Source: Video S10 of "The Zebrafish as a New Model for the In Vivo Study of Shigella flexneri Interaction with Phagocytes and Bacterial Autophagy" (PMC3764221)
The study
The authors inject bacteria into living zebrafish larvae about 3 days old, follow the bacteria and host cells by microscopy, and ask what part autophagy, the delivery of cytosolic material to the lysosome, plays during infection. Most of the work uses Shigella flexneri; this movie uses Mycobacterium marinum, a natural fish pathogen.

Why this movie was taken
It is a live companion to fixed and still images of M. marinum infection. A GFP-Lc3 transgenic larva was infected subcutaneously with DsRed-M. marinum. Green is GFP-Lc3, a fusion to Lc3, a protein widely used to mark autophagosomes; red is the bacteria; overlap looks yellow. One panel, confocal, each frame a maximum projection of 5 planes 2 µm apart. The authors marked three leukocytes that have engulfed bacteria: one with a white arrow, two with white outlines. One frame every 2 min 30 s; the printed clock (h:min:s) runs from 00:00:00 to 01:22:30, with zero at about 1 h 10 min after infection. Scale bar 20 µm.

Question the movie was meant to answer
How does the GFP-Lc3 signal in the marked cells behave over time relative to the bacteria inside them, and is it alike in all three?

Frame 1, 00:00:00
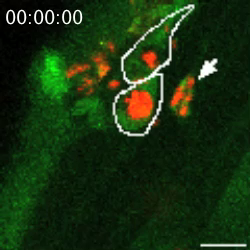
Leukocytes under the skin of the larva have already engulfed *M. marinum* about 70 minutes after injection, and the movie asks whether they direct Lc3 to this cargo. These are probably macrophages or neutrophils, but no lineage marker distinguishes them here. Phagocytes normally enclose bacteria in a phagosome that matures by fusing with lysosomes, a step pathogenic mycobacteria can hinder. In other work, Lc3 is diffuse in the cytosol until it is coupled to lipid, then gathers on autophagosomes around exposed bacteria or damaged vacuoles, or directly on single-membrane phagosomes (PMC7694021). GFP-Lc3 alone cannot separate these routes or prove bacterial killing.

The three marked cells start in different states. The lower outlined cell holds a compact bacterial mass roughly 12 µm across, and the upper, elongated cell a smaller clump; in both, GFP-Lc3 is mostly weak and diffuse in the cytoplasm, with no clear ring around the bacteria. The arrowed cell carries several separate clumps with GFP-Lc3 between and alongside them, so Lc3 may already be associated with its cargo, although the projection could overlay cytoplasm on bacteria. Surrounding tissue also expresses the reporter, and one bright GFP-Lc3 patch contains no obvious bacteria, so brightness alone does not signify a response to infection.

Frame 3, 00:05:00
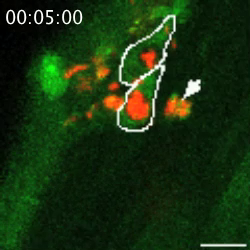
The arrowed leukocyte is remodelling its shape within minutes, probably by actomyosin contraction and retraction of its protrusions. It goes from a spindle about 18 µm long to a rounded body about 11 µm across, and the bacterial clumps it carries are drawn together. GFP-Lc3 now overlaps the bacteria more widely, but compaction alone could stack cytoplasm over bacteria in the projection, so this is not yet evidence of new Lc3 recruitment.

The outlined cells also change shape without redistributing Lc3. The lower one narrows, and its bacterial mass is reshaped with it into a teardrop, suggesting that the cargo is deformable and is squeezed by the moving cell. GFP-Lc3 in both cells stays diffuse, with no ring, so the difference from the arrowed cell persists.

Between 2.5 and 5 minutes another bacterial cluster with some GFP-Lc3 overlap appears against the lower cell, probably carried in by an unmarked phagocyte, either from alongside or from outside the imaged depth.

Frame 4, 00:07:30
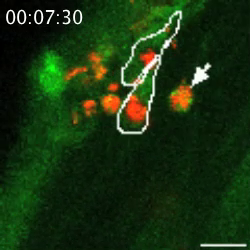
The arrowed leukocyte is still motile after contracting. Its rounded body shifts about 5 µm in 2.5 minutes, within the range of slow leukocyte crawling, and carries its packed bacteria along. A small bacteria-containing bump projects from its leading side, perhaps a new protrusion. GFP-Lc3 remains mixed with the cargo and now also shows as separate patches along its edge. These could be Lc3-coated compartments or thin cytoplasm pushed outward by the bacterial mass; without a continuous ring, neither is favoured.

The outlined cells stay in place but become slimmer, and the upper one draws out a thin extension. Neither gathers GFP-Lc3 on its bacteria. In the lower cell the diffuse signal is clearest in the tapered end and faint around the mass at the broad end, as expected if bulky cargo displaces cytosol.

The unmarked cluster beside the lower cell rounds up to about 8 µm and keeps some Lc3 overlap, consistent with a separate phagocyte contracting around its load.

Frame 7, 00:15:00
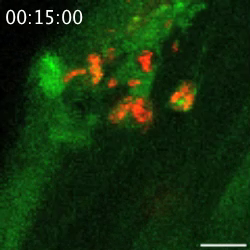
The arrowed leukocyte begins to concentrate GFP-Lc3, and the patch it forms cannot be explained simply by cytoplasm stacked over packed bacteria. A patch 2-3 µm across stands out beside the bacteria at 10 minutes and largely fades at 12.5, leaving a weak bacteria-poor edge. By 15 minutes a brighter patch lies among the clumps, with a peak about a quarter above that of the first frames after allowing for a field-wide rise of 7%. If it is the same structure, it moved relative to the cargo as the cell changed shape. It could be an Lc3-rich compartment or clustered autophagosomes, but a thick pocket of cytosol or a change of depth remains possible, and no ring encloses the bacteria.

The lower cell's bacterial mass re-rounds, then between 12.5 and 15 minutes loosens abruptly and meets the spreading load of its unmarked neighbour. The two cells are probably reshaping against each other; transfer, fusion or lysis cannot be excluded. GFP-Lc3 stays diffuse in the lower cell and in the upper one, which holds its clump in place.

A second unmarked cluster further away elongates, then vanishes within one frame, too fast for digestion, so its carrier probably left the imaged depth.

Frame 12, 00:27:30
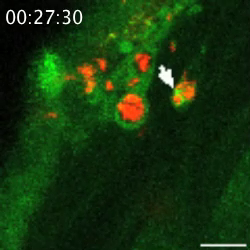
The arrowed leukocyte accumulates concentrated GFP-Lc3: by 25-27.5 minutes the bright area among its bacteria covers about 14-16 µm², against about 7 at 15 minutes and 2 at the start, while the whole field brightens by only 13%. The patches shift between bacterial clumps and cell edge without being lost, favouring growing Lc3-rich compartments over passing cytosolic pockets.

The unmarked phagocyte separates from the lower leukocyte by 17.5 minutes and crawls away with its own bacteria at roughly 3 µm/min, stretching until only a fragment remains in view. This argues against the fusion or lysis left open earlier, though a small transfer of bacteria remains possible.

The lower cell's mass shrinks to about 10 by 7 µm by 20 minutes, then between 22.5 and 25 minutes becomes a disc about 12 µm across, close to its size at the start. This is too fast for growth. A GFP-Lc3 rim appears around it in the same frame, so both probably came back into the imaged depth, or the load was rearranged. The rim is no brighter than nearby diffuse signal, so it probably represents cytosol squeezed around a large vacuole, but Lc3 on the vacuole membrane cannot be excluded. The upper cell still shows no enrichment on its clump.

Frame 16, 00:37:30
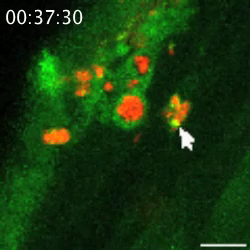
The arrowed leukocyte keeps a concentrated GFP-Lc3 compartment while it crawls and repositions its load. The patch lies among the bacteria at the cell's edge, and by 35 minutes it is a compact structure about 4 by 2 µm with almost no bacterial signal. By 37.5 minutes a similar patch coincides with bacteria. If it is the same structure, Lc3-rich compartments may be docking with bacterial vacuoles or enclosing bacteria, but the projection could also stack the two at different depths. The cell shifts about 6-7 µm between 32.5 and 35 minutes as its cargo spreads into separate clumps, so the patch is not simply a product of compaction.

The lower cell's bacterial disc stays about 12 µm across. Its GFP-Lc3 rim brightens by about a quarter and closes in against the bacteria, more than the 7% rise of the whole field, but only draws level with the cell's diffuse cytoplasm. This is still consistent with displaced cytosol, perhaps through a small change of depth, although weak Lc3 on the vacuole membrane would look similar. The upper cell remains unenriched.

The unmarked carrier's last fragment vanishes by 30 minutes. A 12 µm bacterial load then appears abruptly nearby at 37.5 minutes, perhaps the same phagocyte returning to the imaged depth.

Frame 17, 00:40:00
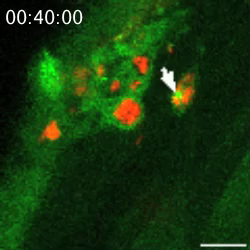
The arrowed leukocyte moves its concentrated GFP-Lc3 compartment along with it while crawling, and the compartment changes place relative to the bacteria. The cell shifts about 8 µm in 2.5 minutes, roughly 3 µm/min. The Lc3 patch, about 4 µm across, moves about 12 µm and goes from the trailing edge of the load to a notch between clumps. Part of it is now nearly free of bacterial signal, while the rest overlaps the adjoining clump. If it is the same structure, this suggests an Lc3-rich compartment abutting bacteria more than a coat enclosing them, although depth overlap remains possible. Faint cytoplasm now visible behind the cargo is far dimmer than the patch, further weakening the cytosolic-pocket explanation.

The lower cell's disc shifts slightly and becomes a little angular. Its GFP-Lc3 rim holds the level it reached at 37.5 minutes, close to that of the cell's cytoplasm and far below the arrowed cell's patch. The upper cell remains unenriched.

The unmarked load condenses from about 12 µm long to a 7 µm wedge with a thin tail, probably inside a contracting, still-motile phagocyte.

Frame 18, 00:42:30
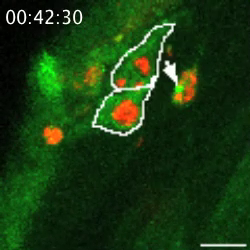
The arrowed leukocyte now keeps its concentrated GFP-Lc3 compartment largely separate from the bacteria. The patch, about 4 µm across, has lost most of the overlap it had at 40 minutes. It sits at the cell's edge against a discrete bacterial clump with only a faint Lc3 signal of its own. This supports an Lc3-rich compartment beside the cargo rather than a coat, perhaps clustered autophagosomes. A fully acidified autolysosome is less likely, because GFP-Lc3 signal is lost as autophagosomes acidify (PMC7694021). Contact or fusion with a bacterial vacuole is not resolved. The cell itself slows, its load shifting only about 3 µm.

The lower cell's GFP-Lc3 fills its cytoplasm around the unchanged bacterial mass, and the rim blends into it, further favouring displaced cytosol. The redrawn outline places two small clumps beside the main one in the upper cell. One had lain just outside the earlier outlines and moves about 6 µm toward the main clump between 37.5 and 42.5 minutes, so the upper cell may have taken it up or drawn it in; none of the clumps gathers Lc3.

The unmarked phagocyte's wedge becomes a lobed mass about 8 µm across and loses its tail, consistent with continued contraction.

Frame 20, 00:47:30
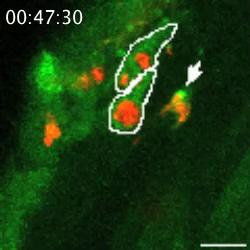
The arrowed leukocyte resumes crawling after a near pause, and its concentrated GFP-Lc3 compartment stays with it. The bacterial load shifts only 1-2 µm by 45 minutes, then about 8 µm by 47.5, while its front splits into two prongs, probably because bacteria are pushed into branching protrusions. The Lc3 patch advances only about 3 µm and ends at the rear of the load. Its rim is free of bacterial signal, but it grades into overlap with the nearest clump, so the separation seen at 42.5 minutes was not lasting. Repeated contact with bacterial vacuoles is plausible; fusion is unresolved.

A small bacterial spot beside the upper cell, almost stationary since the start with little Lc3, now gains a GFP-Lc3 punctum at one end. Its bacterial signal hardly changes, so new Lc3 recruitment is more likely than a move into the imaged depth; its host is unclear.

The lower cell rounds, then narrows and tapers along its neighbour, leaving its 12 µm bacterial mass in place. GFP-Lc3 fills the taper without gathering on the cargo, again like displaced cytosol. The upper cell slims, also without clear enrichment on its clumps. One small clump assigned to it earlier now lies on the shared border and could belong to either cell.

The unmarked phagocyte's load stretches again to about 12 µm.

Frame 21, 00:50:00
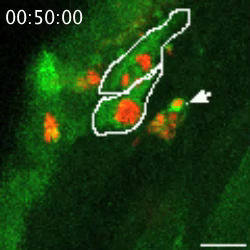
The arrowed leukocyte now has its concentrated GFP-Lc3 pressed against one bacterial clump, while the rest of its load has spread into several pieces that lack comparable enrichment. As the main load shifts about 9 µm, this clump, roughly 4 µm across, lags behind it. Lc3 forms a bright crescent on the side facing the other bacteria and partly overlaps the clump. This suggests selective association with one bacterial compartment, perhaps partial coating, docking or fusion of an Lc3-rich organelle. An incomplete crescent cannot tell these apart, and the clump may have moved onto the patch rather than gathered new Lc3.

The outlined cells spread instead of crawling away. The lower one broadens on the side away from the arrowed cell, leaving its 11-12 µm bacterial mass off-centre, and the upper one lengthens from about 40 to 54 µm. Diffuse GFP-Lc3 fills both cells without concentrating on their bacteria, so cytosolic reporter is plentiful there but is not visibly recruited.

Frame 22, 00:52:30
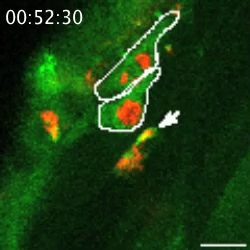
The arrowed leukocyte abruptly speeds up and carries its Lc3-enriched bacterial clump with it, which strengthens the case that the two are physically associated. The main load travels about 21 µm in 2.5 minutes, roughly 8-9 µm/min against about 3 µm/min before. It passes over a faint bacterial fragment that has drifted slowly near the lower cell since the start, so this fragment is not part of the arrowed cell's load. The speed is brisk for a leukocyte but does not settle its lineage.

The cell's contents stretch over about 26 µm, with the Lc3-rich clump still trailing and drawn out to about 8 µm. GFP-Lc3 now overlaps much of this clump rather than forming a crescent beside it, while most of the leading load has only weaker signal. Partial coating or docking fits better than chance proximity, but stretching and rotation could also increase the overlap, and fusion remains unresolved.

The outlined cells slim slightly, keep their bacteria in place and still concentrate no Lc3 on them.

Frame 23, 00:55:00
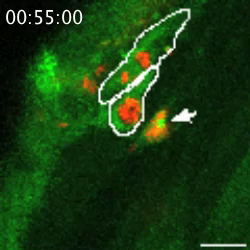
The arrowed leukocyte reverses direction and contracts, pulling its stretched load back toward the formerly trailing Lc3-rich clump. The main bacterial load returns about 17 µm, and contents that spanned 26 µm pack into roughly 15 µm. Dim cytoplasm lags on the abandoned side, probably in the retracting former front. The slowly drifting bacterial fragment that lay there before the cell arrived is uncovered again, so the cell neither shed it nor carried it off. Actomyosin contraction could drive this recoil, though repolarised crawling is equally possible.

GFP-Lc3 is again concentrated in a compact patch about 4-5 µm across, with little bacterial signal at its centre and bacteria on both sides. The broad overlap at 52:30, which I read as favouring partial coating or docking, is therefore better explained by a separate Lc3-rich compartment that travels with the cargo; transient docking remains possible.

The lower cell draws in its broad side around a mass of unchanged size that now shows a small bacteria-poor gap. The upper cell extends to about 55 µm. Neither enriches Lc3 on its bacteria. The distant unmarked phagocyte's load shrinks to a fragment, probably by leaving the imaged depth.

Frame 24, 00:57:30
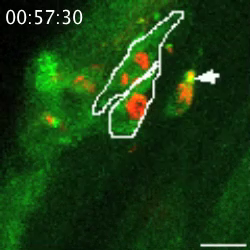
The arrowed leukocyte sets off again, away from the lower cell, and its concentrated GFP-Lc3 is now at the leading end of its load, so this compartment holds no fixed place along the migration axis. The load moves about 19-21 µm in 2.5 minutes (roughly 8 µm/min), while dim cytoplasm trails behind, probably in a contracting rear. Lc3 now strongly overlaps a 3-4 µm bacterial clump at the tip, with a bacteria-poor margin on one side. Repeated separation and overlap suggest transient docking or changing depth alignment; a lasting coat is less likely.

The older bacterial fragment near the lower cell stays put without Lc3 enrichment, so contact with the passing leukocyte did not lead to its uptake.

The lower cell's mass shifts 3-4 µm to one side and keeps its small gap, and the upper cell slims; in both, Lc3 stays diffuse. In contrast, a distant unmarked bacterial cluster now lies against a bright Lc3 spot, so such enrichment may not be unique to the arrowed cell.

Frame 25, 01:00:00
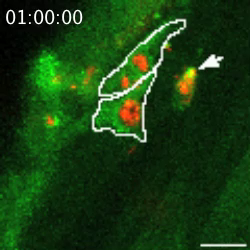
The arrowed leukocyte has almost stopped advancing and is pulling in its rear, a shift from fast crawling to contraction. Its Lc3-rich leading end moves only 1-2 µm, against about 19 µm in the previous interval, while the dim cytoplasm behind draws up and the bacteria pack from roughly 19 to 15 µm, closing most of the gap behind the tip clump. Concentrated GFP-Lc3 stays at that tip, brightest on one side and grading into overlap with bacteria. The association therefore survives a stop in movement, but still looks like a compartment abutting or docking with bacteria, not a complete coat.

The lower cell spreads away from the arrowed cell and shifts its bacterial mass about 4 µm the same way. A small bacteria-free gap travels within the mass, so the load behaves as one packed unit, probably in a large vacuole. The upper cell shortens by about 10 µm. GFP-Lc3 remains diffuse in both.

The distant unmarked cluster keeps its adjacent Lc3 spot, strengthening the suggestion that enrichment is not unique to the arrowed cell.

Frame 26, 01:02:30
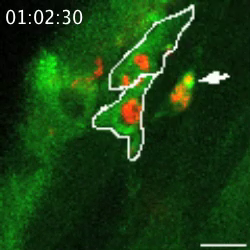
The arrowed leukocyte turns back toward the lower cell: its main load shifts about 4-5 µm and a thin cytoplasmic process extends ahead of it, probably a new protrusion, though a retraction fibre is possible. The Lc3-rich tip now trails, moving only about 3 µm. There GFP-Lc3 borders a 3-4 µm bacterial clump on several sides and is brightest facing the rest of the load. This incomplete rim is better evidence for Lc3 around one bacterial compartment than the earlier one-sided patches, so a partial coat becomes plausible again, as does a wrapping or docked organelle.

The lower cell extends a lobe over a bacterial fragment that lay just outside its outline, perhaps to engulf it. A GFP-Lc3 band brightens beneath its main mass, but still resembles packed cytosol. The upper cell advances around stationary bacteria, and its outline reaches a small Lc3-positive bacterial spot; its own main clumps remain unenriched.

The distant cluster and its Lc3 spot fade together, probably by leaving the imaged depth.

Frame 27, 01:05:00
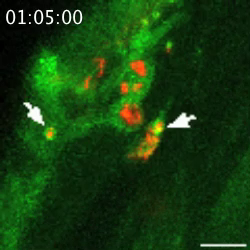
The arrowed leukocyte makes its longest run so far, moving about 25 µm past the lower cell (roughly 10 µm/min) in the direction of the thin process seen at 01:02:30, so that process was probably a leading protrusion. Its load stretches to about 22 µm, while the Lc3-rich bacterial clump stays at the trailing end, with a thin cytoplasmic tail behind. GFP-Lc3 still borders and overlaps this clump unevenly, supporting a durable link to one bacterial compartment: a partial coat or docked organelle.

A newly arrowed bacterial spot, distant from this cell, now has a nearly continuous GFP-Lc3 rim about 5 µm across. It lies where the faint distant cluster was at 01:02:30, and its bacterial signal brightened too, so this is probably the same Lc3-associated cluster returning to the imaged depth rather than Lc3 recruited within 2.5 minutes.

The lower cell's lobe is gone and the arrowed cell's front lies there, so engulfment by the lower cell is unsupported; its mass now looks looser and dimmer. The two formerly outlined cells still show mainly diffuse Lc3 around their large clumps. The small spot beside the upper cell lies outside it and keeps its Lc3 punctum, which has brightened further.

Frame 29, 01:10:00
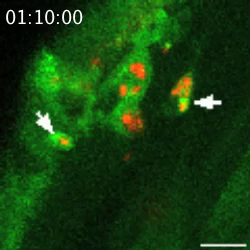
The arrowed leukocyte reverses again, and what I read at 01:05:00 as its trailing tail lies on the side that becomes its front. By 01:07:30 the main load has moved 10-13 µm back while the Lc3-rich compartment barely shifts, so the bacteria pack around it. The whole cell then crawls on 15-18 µm (6-7 µm/min) with Lc3 at the rear. GFP-Lc3 is now brightest in a bacteria-poor band between the main load and a small trailing clump, overlapping that clump. This favours a compartment docked on or capping one bacterial vacuole over a full coat. The older, slowly drifting bacterial fragment is again left where it was.

The second arrowed bacterial spot moves about 5 µm, then 10 µm, probably inside another motile phagocyte. Its Lc3 rim becomes one-sided, then a 10 µm envelope, so the stable coat I suggested at 01:05:00 is less secure; cytoplasm could contribute.

The lower cell's mass shifts about 3 µm and loosens further, and the upper clumps hold still; Lc3 stays diffuse around both. The small spot beside the upper cell keeps its bright Lc3 punctum, still beside the bacterial signal rather than around it.

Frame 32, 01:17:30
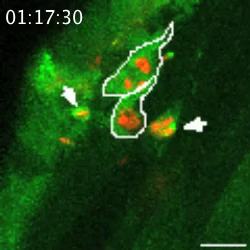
The arrowed leukocyte pauses, packs its cargo and then runs again. Through 01:15:00 its load drifts only a few µm while dim cytoplasm spreads on the side toward the lower cell, then the load travels about 21 µm that way (roughly 8 µm/min), so this was probably a leading protrusion. The Lc3-rich compartment travels with it. The small clump it capped at 01:10:00 merges with the main load, and GFP-Lc3 lies among bacteria, then emerges at the rear edge almost bacteria-free. Lasting capping of one vacuole is therefore less secure; a persistent Lc3-rich organelle with changing contacts fits better.

The second arrowed spot fades and reappears elsewhere, so its identity is uncertain; the spot now marked has a GFP-Lc3 envelope about 7 µm long. A nearby bacterial fragment has little, so enrichment is not uniform.

The lower cell broadens, then rounds. Its mass stays loose with bacteria-poor spaces, as it has been since 01:05:00. At 01:15:00 GFP-Lc3 overlaps this mass more strongly as the surrounding cytoplasm also brightens, but this is gone by 01:17:30, more like cytosol or depth than recruitment. Neither outlined cell shows stable enrichment on its main bacterial clumps.

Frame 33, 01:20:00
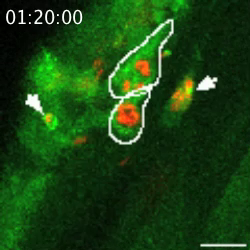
The arrowed leukocyte reverses once more, moving about 17 µm away from the lower cell (roughly 7 µm/min) and stretching its load from about 11 to 16 µm. Dim cytoplasm now trails on the side toward the lower cell, probably in a retracting rear. The GFP-Lc3 patch goes from the old rear to near the new front, wedged between the leading bacterial clump and the rest. One margin is bacteria-poor, the other overlaps bacteria, again fitting a persistent Lc3-rich organelle with changing contacts.

The compartment now marked by the second arrow shows a GFP-Lc3 ring about 5-6 µm across around a dimmer centre only about 2 µm wide, with bacteria at one side. If it is the same structure, it moved about 15 µm. The ring is better evidence of an Lc3-decorated vacuole than the earlier envelope, though its centre is only partly hollow and it does not clearly enclose these bacteria.

The lower cell rounds below its mass, which is larger and more compact again but keeps a central gap. Lc3 stays mainly diffuse in both outlined cells.

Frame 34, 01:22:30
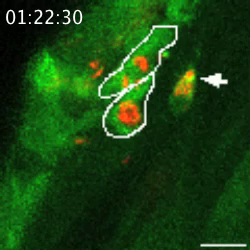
The arrowed leukocyte slows and draws in its rear while keeping its Lc3-rich compartment near the front. Its tip advances only about 5 µm, against about 17 µm in the previous interval, and the load packs from about 16 to 13-14 µm as the dim trailing cytoplasm follows. Concentrated GFP-Lc3 stays just behind the leading clump but overlaps bacteria more, consistent with closer contact or compaction.

The second arrow and its Lc3 ring both disappear. Loss within 2.5 minutes more likely reflects departure from the imaged depth than digestion, so its fate is unknown.

The lower cell tapers along its neighbour, and the upper cell extends beside it. Both keep their main loads nearly in place with GFP-Lc3 still diffuse. Their cytoplasm is brighter than at the start, but tissue across the field has brightened by about 40% as well, so this is not a response to their bacteria. The small spot beside the upper cell still carries its Lc3 punctum.

The three marked cells therefore differ over 82.5 minutes: one keeps concentrated Lc3 with changing bacterial contact, while two show no stable recruitment to their main loads. Phagosome damage, maturation or cell type could explain this, but none is reported here, nor is bacterial killing.

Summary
Leukocytes beneath the larval skin had already engulfed *M. marinum* when the movie began, and they handled the bacteria differently over 82.5 minutes. In other work, Lc3 moves from cytosol onto autophagosomes or phagosomes once it is coupled to lipid. At 00:00:00 the arrowed cell already had some GFP-Lc3 among its bacterial clumps. Its concentrated signal then grew, unevenly, from about 2 µm² to about 15 µm² by 25 minutes, allowing for a slow brightening of the whole field, and stayed high to the end. This probably represents a persistent Lc3-rich compartment, which alternately overlapped bacteria (00:52:30) and separated from them (00:42:30, 00:55:00). After 50 minutes the cell ran, paused and reversed repeatedly, at up to about 10 µm/min.

The two outlined cells changed shape but stayed nearly in place. The lower one's bacterial load, about 12 µm across at the start, shrank in view by 20 minutes, returned to that size by 25, and showed a central gap from about 00:55:00. GFP-Lc3 around it looked like displaced cytosol. The upper cell kept small clumps without stable enrichment and seemed to gain one at about 00:42:30. A tiny stationary bacterial spot beside it gained a GFP-Lc3 punctum, clear from 00:45:00. Unmarked carriers came and went, probably through the imaged depth.

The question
The movie answers this partly. It shows clearly that the three cells are not alike. The arrowed cell gathers GFP-Lc3 during the first 25 minutes, then keeps it beside or over some of its bacteria (00:37:30, 00:52:30, 01:02:30, 01:22:30), with position and overlap changing. The outlined cells, although their cytoplasm contains reporter, keep it mostly diffuse around their main loads in the same frames. The lower cell's rim brightens between 00:27:30 and 00:37:30 but only to the level of its cytoplasm, and never becomes a distinct coat.

It does not show whether the arrowed cell's Lc3 encloses bacteria, docks with their vacuoles or lies at another depth. The same paper's *Shigella* movie in GFP-Lc3 larvae shows closed Lc3 rings around bacteria, and no ring that complete is seen in this cell. Some association may predate zero, and later peaks saturate, so onset and final amount are uncertain. Autophagy and bacterial killing are not demonstrated.

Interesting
1. The Lc3-rich compartment travels with the cargo but occupies the front or rear at different times (00:52:30, 00:57:30, 01:22:30). It may be an Lc3-decorated phagosome or clustered autophagosomes with changing contacts; a fully acidified autolysosome is less likely, because GFP-Lc3 signal is lost on acidification (PMC7694021). I am moderately confident it persists, but unsure of its identity. Faster three-dimensional imaging with a lysosomal marker, then electron microscopy of the same cell, could test this.

2. The small bacterial spot beside the upper cell gains Lc3 while barely moving and keeping its bacterial signal: its Lc3 signal above background more than triples between 15 and 67.5 minutes. This is the clearest view of new Lc3 gathering beside bacteria, but its host cell is unknown. A membrane marker would identify the host.

3. The Lc3-enriched cell is the most motile of the three marked cells. This could reflect lineage, activation or a lighter load. The contrast is clear, but a link to Lc3 is weak with three cells. Neutrophil and macrophage reporters, with tracking of many cells, could test it.

4. The lower cell's load develops a central gap that is still visible at 01:22:30. Bacteria may line a spacious vacuole, or simply pack loosely around bacteria-free material. The gap is fairly clear, its nature uncertain. A vacuole-membrane marker and a fluid-phase dye could distinguish these, and a galectin reporter could test for membrane damage.

